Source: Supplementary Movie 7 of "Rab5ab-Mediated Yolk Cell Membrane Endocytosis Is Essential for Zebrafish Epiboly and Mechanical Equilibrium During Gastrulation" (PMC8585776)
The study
The authors ask what membrane removal in the yolk cell does during zebrafish epiboly, when the enveloping layer (EVL, the superficial cell layer) and the blastoderm spread over the yolk cell towards the vegetal pole. They inject morpholinos into the yolk syncytium at the 512-1024-cell stage, so that the knockdown is confined to the yolk cell ("YMO" embryos). The target, rab5ab, encodes a small GTPase of the vesicle internalization pathway.

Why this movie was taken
To compare EVL cells at the margin in the two conditions. Left panel: control YMO; right panel: rab5ab YMO (medium dose). Embryos are transgenic Tg(β-actin:m-GFP); green is membrane-targeted GFP. Confocal time-lapse, 161 frames. The printed clock runs from 00:00 to 13:20; its units are not labelled, but hours:minutes is likely (about 5 min per frame). Scale bar 25 µm. Panel orientation is not labelled.

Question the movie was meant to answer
How do the shape of the marginal EVL cells and the movement of the EVL margin compare between control and rab5ab YMO embryos?

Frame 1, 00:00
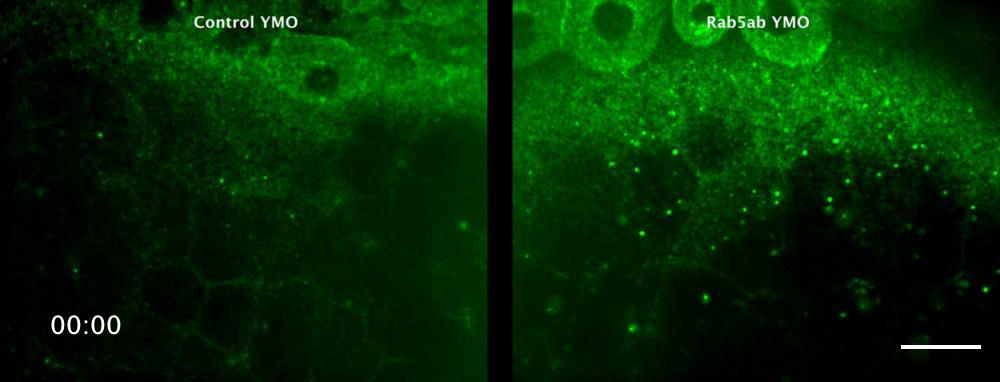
Zebrafish epiboly couples two parts: the EVL, a thin epithelial sheet, and the yolk cell it spreads over. In other work, the marginal EVL cells are attached to the yolk syncytial layer, the nucleated cytoplasm at the yolk surface. Actomyosin there pulls the margin vegetally, while endocytosis just ahead of it removes yolk membrane. Rab5 GTPases drive the early endosome step of that uptake. Because the rab5ab morpholino is confined to the yolk cell, any change in EVL shape or advance should originate in the yolk and reach the EVL through their attachment.

Both embryos appear to be early, with the blastoderm edge barely in view and most of the field still yolk, so the vegetal pole probably lies beyond the yolk side. Membrane GFP outlines large cells with dark, GFP-poor nuclei. Those in the rab5ab YMO are rounded and about 25 µm across; the clearest control cell looks flatter and its borders are less distinct. Next to the cells, a granular band is probably the external syncytial layer, giving way to dimmer yolk with faint lines. Bright puncta, possibly vesicles, are more numerous in the rab5ab yolk, but one frame at possibly different focal depths cannot show whether uptake is impaired. Elongation and advance remain to be seen.

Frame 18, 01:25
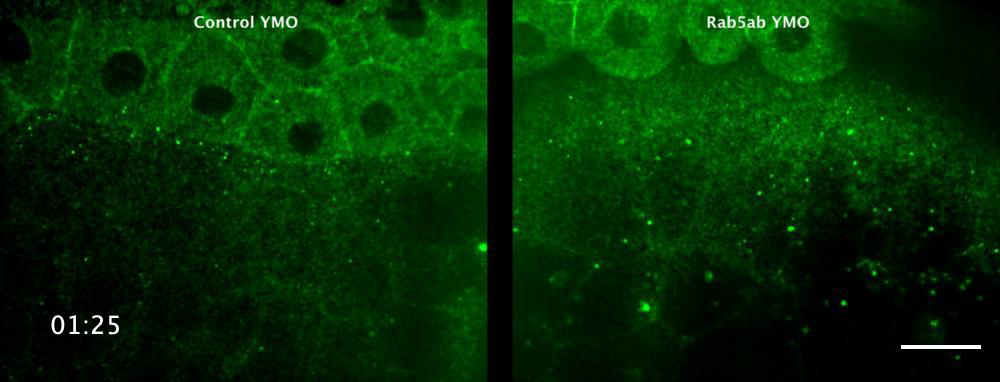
The control EVL is spreading vegetally as a continuous sheet, while the rab5ab YMO sheet barely advances. One control marginal cell, followed by its GFP-poor nucleus, moves about 18 µm at a fairly steady pace, bringing several rows of flat, tightly joined cells into view. The rab5ab cells advance only about 2–4 µm and stay rounded, with a scalloped front. Their shape could mean weak or uneven tension along the margin, but normal embryos also start with a ragged edge that straightens later (PMC13139408), so a delay is equally possible. Neither embryo shows clear vegetal elongation yet.

In the control, membrane-GFP puncta come to line the smooth EVL–yolk boundary, where localized uptake would be expected; whether they are endosomes is unproven. Yolk features well ahead of this margin drift a few micrometres vegetally. In the rab5ab yolk, puncta stay scattered, and those farther from the cells creep about 3–6 µm the other way, toward the EVL, while the granular layer beside the cells, probably external syncytial cytoplasm, dims and spreads vegetally. The yolk is therefore not simply moving away from the EVL as one body; its cytoplasm probably redistributes, though a change in focus or embryo tilt could contribute. The control cell's indistinct borders at the start were probably also partly focal, since its outlines are now clear.

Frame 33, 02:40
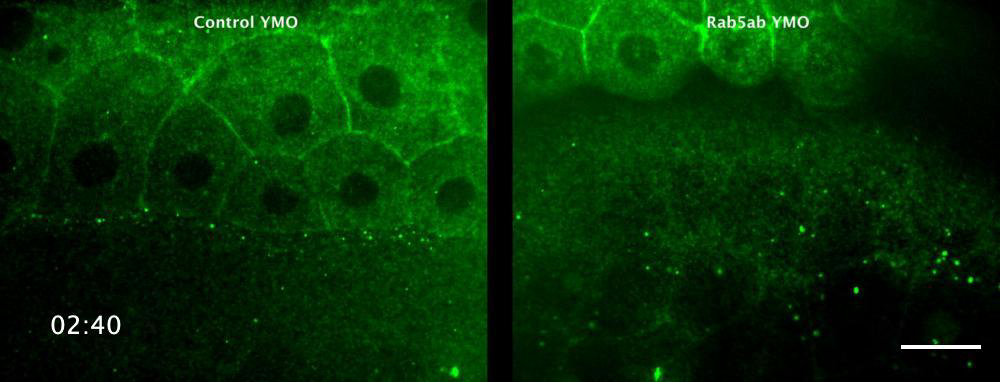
The control EVL margin is straightening as it advances. The sector that lagged moves about 30 µm, against about 23 µm where one cell had bulged ahead, so the marginal nuclei now lie nearly in a row behind a smooth front. This evening-out suggests a pull shared along the margin, probably by the syncytial actomyosin. At least one marginal cell lengthens modestly along the direction of advance, but its neighbours remain broad.

Membrane-GFP puncta travel with the control margin and concentrate just ahead of it, while more distant yolk loses its scattered puncta. This strengthens the case for localized membrane uptake, without identifying the puncta as endosomes.

The rab5ab EVL advances only about 7–8 µm. Straight borders show its cells still meet one another, yet their yolk-facing edges stay scalloped, consistent with poor tension along the margin rather than a loss of cell–cell contact. A dim zone widens between them and the granular yolk layer, whose puncta remain dispersed; probably yolk cytoplasm is moving away, but tilt or focus could produce this without detachment.

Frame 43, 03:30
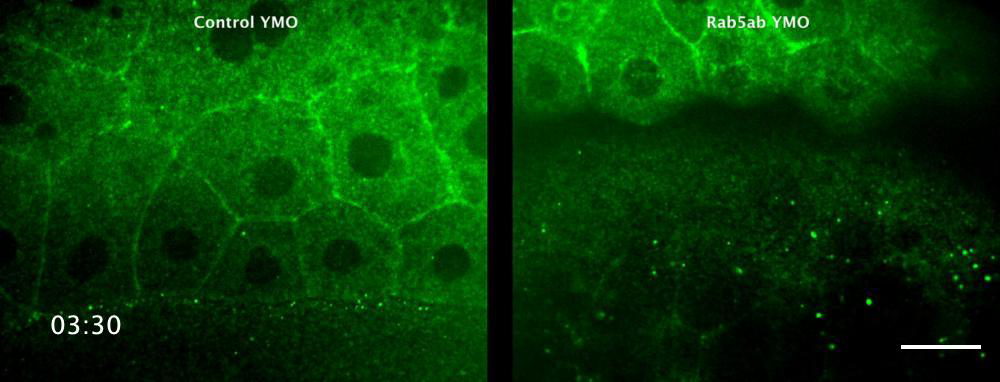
The control EVL is being drawn vegetally at a steady, coordinated pace. Its margin advances about 22 µm over most of its width and nearly 30 µm in the sector that lagged earlier, so the front stays smooth. Marginal cells in that sector lengthen, one from roughly 37 to 44 µm along the direction of advance, while others barely change shape. Cells behind the margin move by similar distances, so the sheet is mostly translating, with some local stretching. Membrane-GFP puncta stay in a narrow row at the moving boundary, consistent with yolk membrane being removed there as the sheet arrives.

The rab5ab EVL gains only about 7–8 µm. Its cells remain joined and broad, and one marginal cell's front still lags behind its neighbours', which fits poorly shared tension. Trackable yolk puncta move only about 3–4 µm, so the EVL gains on them. This weakens my suggestion that yolk cytoplasm moving away widens the dim zone; surface curvature or focus may contribute more.

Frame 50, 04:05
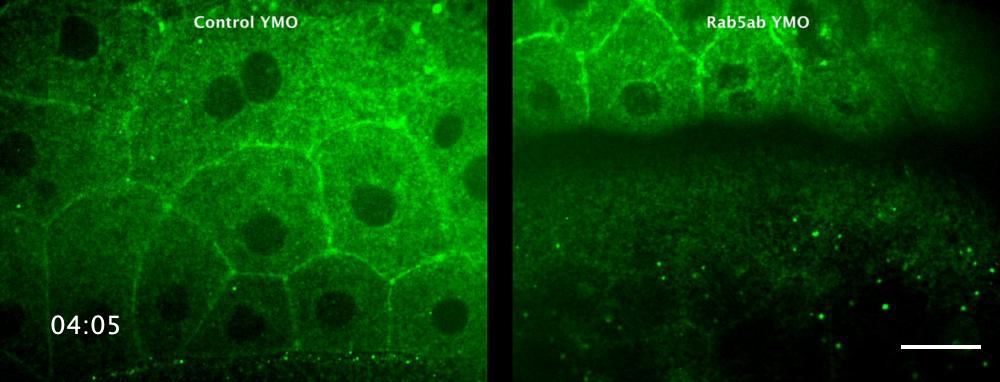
The control EVL is still carried vegetally as one sheet. Its margin and the nuclei of the first two rows each move about 15–18 µm, so the cells mostly translate instead of lengthening further. The tension is probably spread over several rows through the intact cell–cell borders. Membrane-GFP puncta stay packed in a narrow row ahead of the margin, so the suspected uptake zone moves with the sheet.

In the rab5ab YMO, marginal nuclei advance only about 6–7 µm. The recessed parts of the front gain about 5–6 µm and the bulging parts about 2–3 µm, so the scalloped edge flattens. The earlier scalloping was therefore not a fixed defect; some tension along the margin probably builds up slowly, though changing focus could contribute. Nearby yolk puncta barely shift vegetally, so poor clearing of yolk surface ahead of the EVL remains plausible.

One rab5ab marginal cell now shows two GFP-poor, nucleus-like areas; division, binucleation and a deeper overlapping nucleus cannot be distinguished.

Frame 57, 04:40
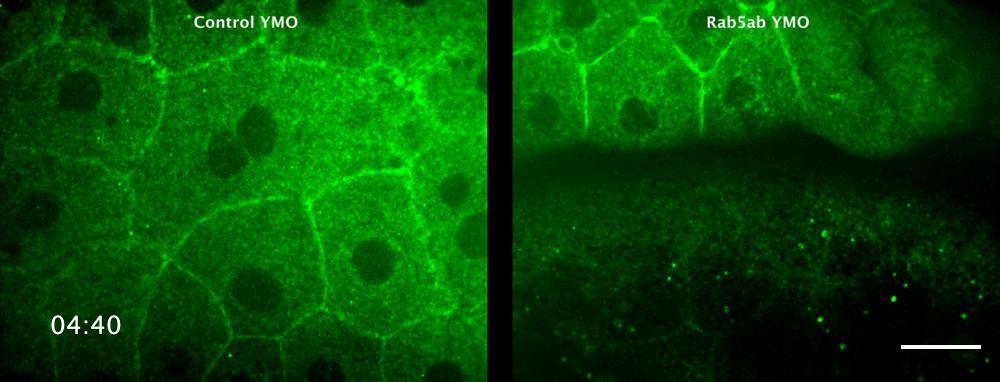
The control EVL keeps spreading as a cohesive sheet. Its nuclei advance about 17–18 µm across several rows, carrying the puncta-lined margin out of view by about 04:20, so yolk uptake there can no longer be followed. One second-row cell's side border lengthens from roughly 28 to 33 µm along the direction of advance, as the border behind it lags the one ahead. The vegetal pull is therefore probably reaching submarginal cells through their junctions, stretching them modestly.

The rab5ab EVL advances only about 4–6 µm over most of its width, and nearby yolk puncta show no consistent vegetal movement. A rounded, furrowed cell mass pushes into one sector, where the front bulges about 8 µm. This is probably folding or crowding against a slow margin, although deeper cells or a focus shift are possible. The earlier flattening of the front was thus not lasting. Of the two nucleus-like areas, one stays round and dark while the smaller one fades; no border forms between them, which argues against a completed division, but a second nucleus drifting out of focus or a deeper overlapping nucleus remains possible.

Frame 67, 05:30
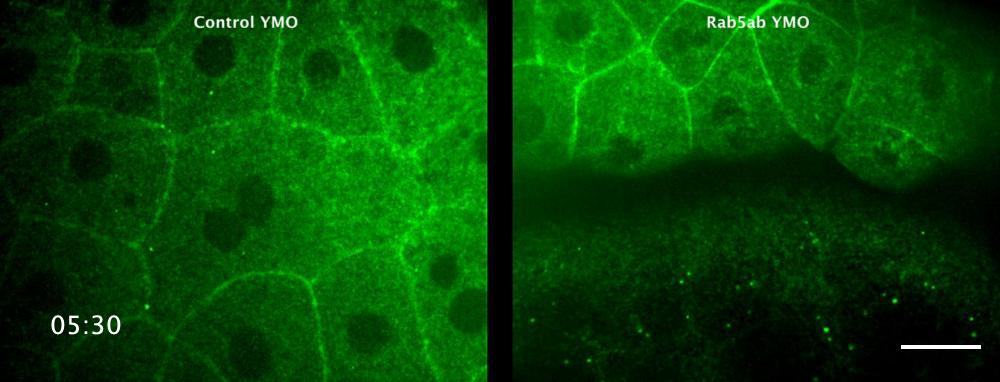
The control EVL keeps being drawn vegetally at a steady pace. Nuclei and cell corners advance together by roughly 20–25 µm, and the large cell with two closely paired nuclei, probably binucleate, lengthens only slightly. The pull therefore mostly carries the sheet along as a unit, with little new stretching this far behind the margin.

The rab5ab EVL gains only about 4–9 µm. The fastest sector is the bulge, which pushes out about 10 µm. It now resolves into bordered cells: a small rounded one projects past a notch, and beside it a larger cell tapers toward the notch. This corrects my reading of a folded mass; the bulge looks more like marginal cells crowding or rearranging, although better focus may be what reveals their borders. Uneven advance between neighbours again fits poorly shared tension at the margin. The yolk ahead moves unevenly too: puncta in the granular band nearest the EVL shift about 3–9 µm vegetally, roughly keeping pace with it, whereas those farther out mostly move less than 3 µm. Near the margin, therefore, yolk cytoplasm is probably carried ahead of the EVL rather than standing still.

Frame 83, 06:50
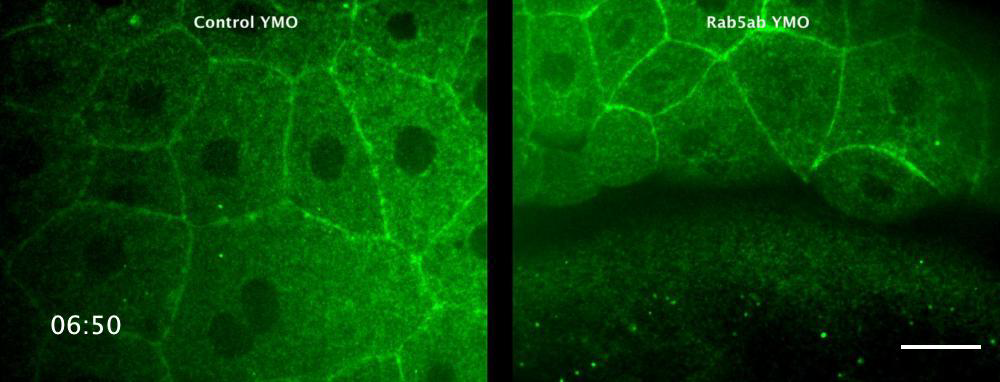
The control EVL is still being hauled vegetally as a joined sheet, at a nearly constant pace. Its nuclei advance about 29–32 µm. The binucleate cell's leading border moves about 32 µm while its rear corners gain only about 27 µm, so this submarginal cell stretches modestly, consistent with pull passing through intact junctions.

In the rab5ab EVL a marginal cell probably divides. Its GFP-poor nucleus fades between 06:15 and 06:20, the cell bulges as one blurred, nucleus-free mass, and at 06:45–06:50 clefts cut in from both its yolk-facing and rear edges, pinching it into two rounded lobes side by side along the margin. That sequence fits nuclear envelope breakdown, rounding and cleavage better than buckling, although focus is poor and no daughter nuclei are visible yet. A corner of the cells behind it drops forward about 17 µm, while most other cells, the notch and the small projecting cell gain only about 4–12 µm. The small cell spreads along the margin to about 40 by 22 µm, the opposite of vegetal elongation, so crowding against a slow margin remains likely there.

Yolk puncta close to the rab5ab front move about 5–9 µm vegetally, similar to the EVL, while a bright one farther out hardly moves. The granular yolk nearest the cells therefore moves with them rather than being fixed ahead of them.

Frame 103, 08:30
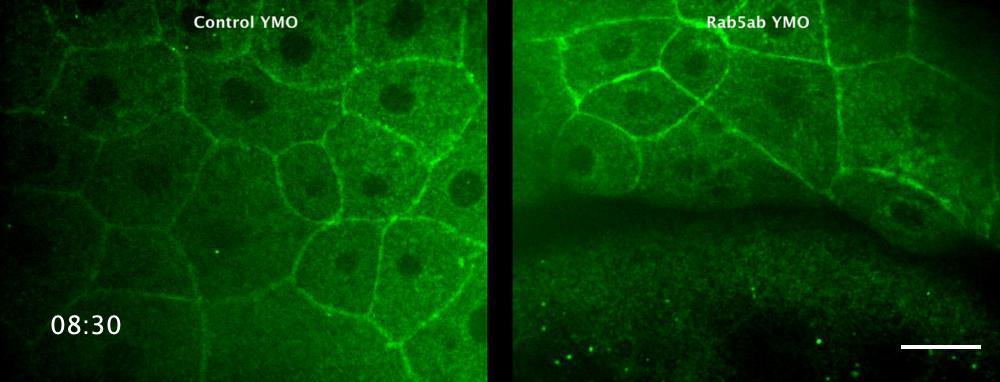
Two neighbouring control EVL cells divide while the sheet is still being drawn vegetally. Their nuclei fade as membrane GFP fills the GFP-poor areas, first in one cell (07:40), then in both (07:55), consistent with nuclear envelope breakdown. By 08:15 new borders cross both cells, and small daughter nuclei are visible in all four daughters by 08:30. Both cells split along the animal–vegetal axis, which was also their long axis. In other EVL work, divisions aligned animal–vegetally release tension and promote spreading (PMC13139408); that probably applies here, though two divisions cannot prove it. Control advance slows to about 20–27 µm over 100 clock minutes, from about 30 µm in the previous 80.

The rab5ab marginal cell that pinched into two lobes now looks divided: one lobe gains a small GFP-poor nucleus from about 07:05, as control daughters do, while the other stays out of focus. The rab5ab front advances unevenly, by almost nothing beside these lobes, about 6–8 µm over the middle and about 10 µm at the small projecting cell. A yolk punctum just ahead of that cell moves vegetally about as far, while more distant puncta show little net shift. Marginal cells also spread along the margin: a rear corner and the notch move apart sideways from about 61 to 79 µm, and an oblique border between them tilts toward the margin. Cells are probably spreading sideways where vegetal advance is resisted, though surface tilt may contribute.

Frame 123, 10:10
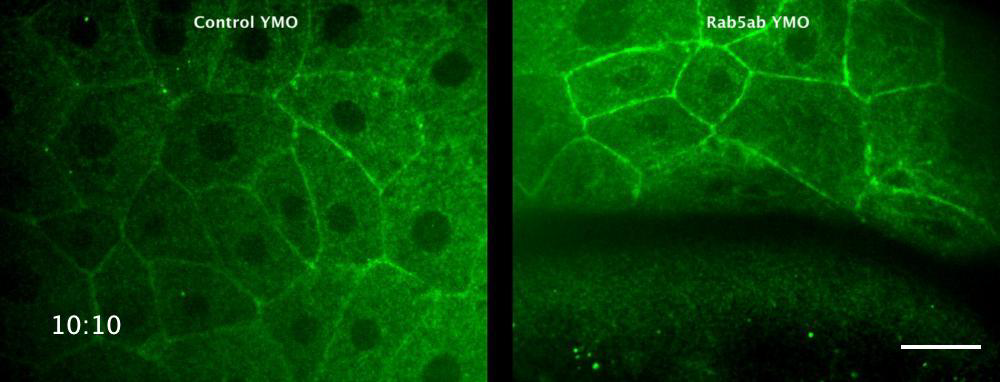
The control EVL keeps dividing and deforming as its vegetal advance slows unevenly. A large neighbour of the earlier daughters, lacking a visible nucleus at 08:30, has become two nucleated cells by 09:20, separated obliquely but mostly along the animal–vegetal axis. An adjacent cell loses its nucleus by 09:10 and divides from about 09:35; small nuclei appear in its two daughters by 09:50, side by side along the margin, so tension does not impose one division axis. More animal rows advance only about 1–15 µm, against about 22 µm near the earlier daughters. One daughter's side border lengthens from about 24 to 37 µm, suggesting the sheet is still stretched from its vegetal side. Cells also shift sideways, by up to about 18 µm and abruptly in places after 09:35, which may be embryo rotation or tissue shear.

The rab5ab EVL compresses against its nearly stalled margin. Rear corners advance 8–10 µm, but the front only about 3 µm over much of its width, and a side border shortens from about 32 to 26 µm. New bright, creased membrane near the notch suggests buckling or overlap. Puncta in the granular yolk nearest the front shift about 3–4 µm vegetally, much like the front itself, while most of those farther out show no net movement, so cells and adjacent yolk slow down together.

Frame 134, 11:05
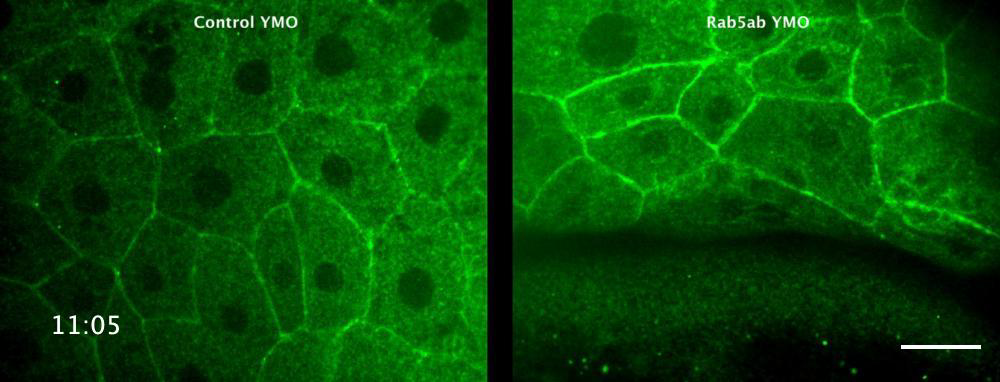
The control EVL regains speed and moves vegetally as a unit. Its cells advance about 10–20 µm over 55 clock minutes, and the more animal rows, now at roughly 9–18 µm, largely catch up, so the earlier slowing was temporary. The border between two earlier daughters stays near 37–39 µm, and their neighbours largely keep their shape. Little new stretch accumulates, probably because the rows behind are now following. No new division is clear.

The rab5ab EVL also creeps forward, so its near-stall was not permanent, but it remains much slower. Cell corners behind the front gain about 5–7 µm and most of the front about 4–8 µm, so compression hardly continues. The broad cell's margin-side border tilts further toward the margin, consistent with sideways spreading. Beside the notch, creased membrane forms bright loops that come and go: they are clear at 10:30, nearly absent at 10:45 and back by 11:05. Such quick turnover fits buckling or overlap moving through the focal plane, though membrane piling up inside a cell is possible. Puncta in the nearest yolk shift about 1–5 µm vegetally, slightly less than the EVL, which therefore gains on them only slowly.

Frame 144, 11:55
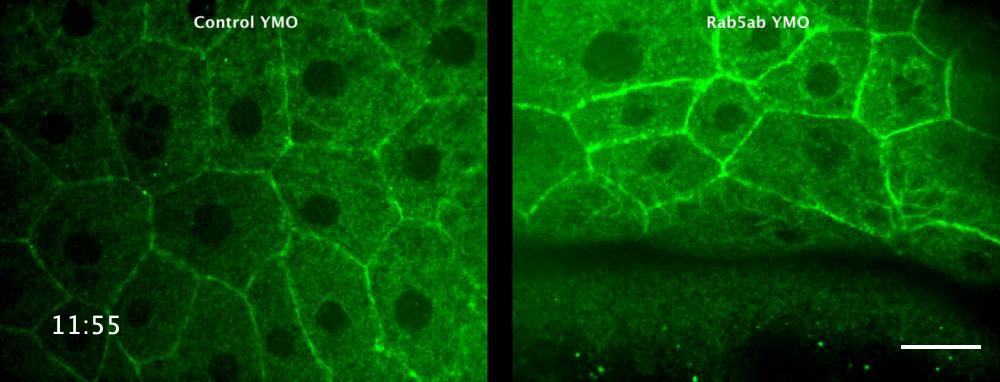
The control EVL still moves vegetally as a joined sheet, but it now shears. Nuclei advance about 11–16 µm over much of the sheet in 50 clock minutes, and only about 7–8 µm on one flank. Between two neighbouring cells, the narrow cell's nucleus moves about 20 µm while the adjacent one gains about 12 µm, and their shared border tilts but stays intact. The vegetal pull, or the resistance to it, is therefore probably uneven around the embryo, although rotation could contribute. No division is clear. One intact control cell holds a cluster of unequal GFP-poor bodies, two large and several small; these could be several nuclei or micronuclei, as after a failed division, or vacuoles.

The rab5ab EVL creeps forward more slowly, with nuclei and rear corners gaining about 3–7 µm and most of the front about 3–5 µm. Most trackable yolk puncta shift less than 2 µm vegetally, and one close to the front about 3 µm, so the EVL gains on them only slowly. At the notch, a side border lengthens by several micrometres, the bright marginal border levels out and the looped membrane thins to fine strands. The membrane is probably partly unfolding, though focus could contribute.

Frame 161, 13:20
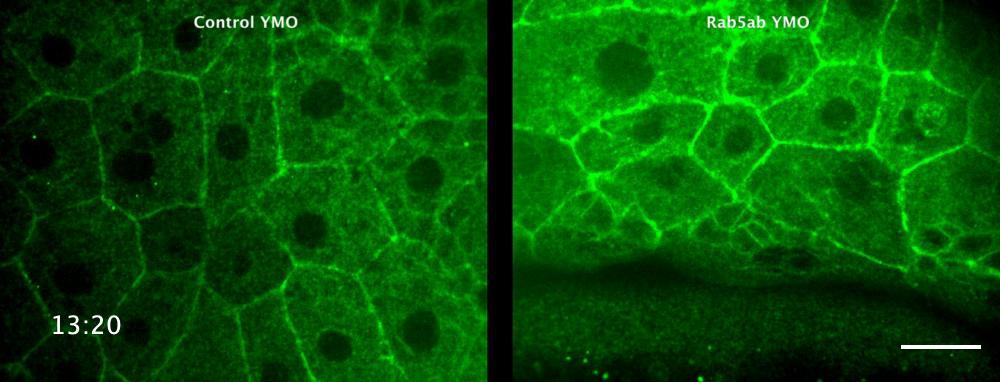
The control EVL slows sharply as one of its cells divides. Most of its nuclei advance only about 4–10 µm over 85 clock minutes, with its margin out of view. The slowing is unlikely to mark the end of epiboly: in other work EVL division becomes negligible by about 60% epiboly (PMC13139408), so a cell dividing now suggests an earlier stage, and rising resistance or a local lull is a better guess. The dividing cell loses its GFP-poor nucleus by 12:50, and by 13:20 a border separates two daughters with small nuclei, lying side by side along the margin. The mother was slightly wider in that direction, so division probably follows cell shape, without implying a strong vegetal pull here.

The rab5ab EVL now moves about as far: most cells and the front gain roughly 4–13 µm, fastest in one sector. The yolk cell thus still permits slow spreading, perhaps through residual uptake at the medium dose. Marginal cells remain broad, but recent compression eases. Looped membrane reappears by 12:10 and forms small compartments at several marginal sites, so the unfolding I proposed was not lasting. Buckled membrane, large vesicles or deeper cells could explain them.

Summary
During epiboly the EVL is drawn vegetally over the yolk cell. In other work, the yolk's syncytial layer pulls the attached margin while membrane is internalized ahead of it, and yolk Rab5ab is needed for that uptake and for full actomyosin recruitment (PMC12912265). From 00:00 to 03:30 the control margin moved roughly 60 µm, straightened, and gathered a narrow row of membrane-GFP puncta, a probable but unproven uptake zone. After it left view (about 04:20), submarginal rows kept moving together through intact junctions, stretching modestly. Control cells divided from about 07:40, and movement slowed unevenly after 08:30, partly recovered, then fell sharply by 13:20.

With rab5ab knocked down only in the yolk, the EVL gained about 14–20 µm by 03:30, and the whole movie brought only about as much advance as the control made in those first hours. Its cells stayed joined, but advanced unevenly, compressed and spread along the margin, nearly stalling around 10:10 before creeping on. Distant yolk puncta barely moved after an early drift toward the EVL, but from about 05:00 those in the granular band nearest the front moved vegetally at a pace close to the EVL's own. The yolk cell probably clears its surface poorly, in line with the reduced dextran uptake in the study's own tracer movie, so the margin meets resistance or receives less pull; this movie shows neither uptake nor force directly.

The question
Partly answered. Margin movement differs clearly: between 00:00 and 03:30 the control margin advances roughly three to four times as far as the rab5ab margin, and smoothly. Shape is less clear. At 03:30 control marginal cells meet a straight front, and some lengthen vegetally while others stay broad. Rab5ab marginal cells are first rounded with a scalloped front (00:00–03:30), then bulge unevenly (05:30), and later are broad or flattened along the margin (10:10, 13:20). In other work the normal edge also starts ragged, and marked elongation comes only late and near the margin (PMC13139408), so a delay cannot be excluded. Late control marginal cells are out of view, so elongation cannot be compared at matching stages. One embryo per condition, curvature and focus also limit the conclusion. The clock's units are doubtful: about 215 µm of control advance in 13 hours would be very slow, when wild-type embryos reach 75% epiboly by 8 hours after fertilization (PMC12912265). Ratios between panels do not depend on the units if both were filmed at the same interval.

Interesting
First, small looped membrane compartments form at several rab5ab marginal sites, clearest at 13:20, and near the notch they come and go from about 10:10. They could be buckled EVL membrane, large vesicles or deeper cells. I am confident they exist, not of their identity. Z-stacks with separate EVL and yolk membrane labels, plus electron microscopy, would distinguish these.

Second, at least five control EVL cells divide after 07:40, three mainly along the animal–vegetal axis and two along the margin. One rab5ab marginal cell probably divides along the margin (06:15–07:05). Yolk-driven tension may influence division orientation, but numbers are small and the panels show different rows, so confidence is low. Whole-embryo nuclear tracking and laser ablation of junctions could test it.

Third, puncta line the advancing control margin but stay dispersed in rab5ab yolk. Rab5ab may help concentrate membrane traffic at the margin. The pattern is fairly clear, its cause uncertain. Dextran uptake with endosome markers, and rescue with morpholino-resistant rab5ab mRNA in the yolk, would test it.

